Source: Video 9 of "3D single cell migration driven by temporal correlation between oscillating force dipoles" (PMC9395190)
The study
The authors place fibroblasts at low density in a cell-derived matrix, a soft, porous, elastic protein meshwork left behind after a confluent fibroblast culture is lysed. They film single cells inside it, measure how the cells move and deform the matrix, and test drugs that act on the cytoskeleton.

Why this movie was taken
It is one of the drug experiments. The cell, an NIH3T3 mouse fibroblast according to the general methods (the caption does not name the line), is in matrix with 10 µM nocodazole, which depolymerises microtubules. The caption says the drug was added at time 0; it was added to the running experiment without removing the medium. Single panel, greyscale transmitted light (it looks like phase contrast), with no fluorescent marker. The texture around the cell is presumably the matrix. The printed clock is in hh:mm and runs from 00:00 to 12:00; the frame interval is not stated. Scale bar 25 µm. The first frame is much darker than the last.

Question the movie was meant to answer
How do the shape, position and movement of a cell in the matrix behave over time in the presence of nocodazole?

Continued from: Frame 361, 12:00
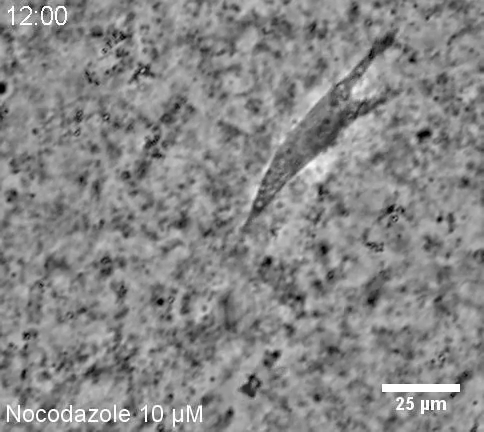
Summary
A fibroblast moves through soft matrix by protruding with actin, gripping through adhesions and contracting with actomyosin. Microtubules normally help keep one end as the front. In nocodazole, the central cell withdrew its long lower process by about 00:36, shortening from roughly 70 to 35 µm, then advanced once between 01:00 and 01:15, pulling the matrix ahead of it back by about 1 µm. From then until about 03:20 its two ends extended in turn, each roughly every 30 minutes. It paused in compact form at 03:30–04:06. Several sites competed around 05:00 while matrix was drawn in from both sides. Both upper processes collapsed by 05:45, and the matrix sprang back by 1–1.8 µm. The two ends seesawed faster and less regularly from 06:42, with lower-end bursts about every 12–15 minutes after 08:12. From 09:30 the cell often stretched to 80–90 µm with two or three processes, yet ended at 12:00 as a forked cell whose body had shifted little since 01:45. The right-hand cell's long process thinned and lost continuity around 01:39–01:51. Its body side withdrew from view by about 04:00, leaving a short spindle that later became an irregular clump.

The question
Partly. The central cell keeps protruding and retracting for twelve hours, changing repeatedly between compact, forked and spindle shapes, but hardly migrates after the first 75 minutes. Its centre shifts by very roughly 25 µm overall, mostly before 01:15 and probably under 10 µm after 01:45; compare 00:36, 01:45, 08:00 and 12:00. In a companion movie, a cell in matrix filmed without a stated drug keeps one forked front and travels well over 100 µm in about two hours twenty. The matrix texture shows that the treated cell still pulls: from 00:57 to 12:00 matrix beyond its upper end moves about 4–5 µm toward it, and beyond its lower end about 2–4 µm, while distant matrix stays nearly still, though the right-hand cell may add to the early shifts. Pulling on both sides without a lasting front fits shape change without migration. The movie cannot show that microtubule loss causes this: it has one well-followed cell, no usable pre-drug record and no microtubule or calibrated force marker.

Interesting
1. The ends begin as a rhythm and lose it. Upper extensions near 01:18, 01:48, 02:21 and 02:42 alternate with lower ones near 01:36, 02:00, 02:30 and 03:00; later intervals vary from about 12 to 33 minutes and both ends may be out together. Migration may depend on the timing between contractions at the two ends rather than on their strength. The pattern is clear for this cell, the cause speculative. Test: track both ends and matrix displacement with and without drug, then activate RhoA locally with light in a chosen sequence.

2. The matrix recoils after the upper processes collapse (05:36–06:18). The collapse therefore relieves pull, probably through adhesion release. The recoil is clear, the mechanism not. Test: image paxillin or zyxin with labelled fibronectin during a collapse.

3. Upper processes regrow along the same line (04:54, 06:30, 11:45). The cell may follow a matrix track or refill a thin surviving thread. Recurrence is fairly certain; the mechanism is not. Test: image labelled fibronectin and cell membrane together at high resolution.

4. The cell is longest late, nearly 90 µm at 10:45. Long processes may not need microtubules, or the drug may be fading or the cell adapting. Confidence is high for length, low for cause. Test: stain tubulin at several times, replenish nocodazole, and measure myosin phosphorylation.

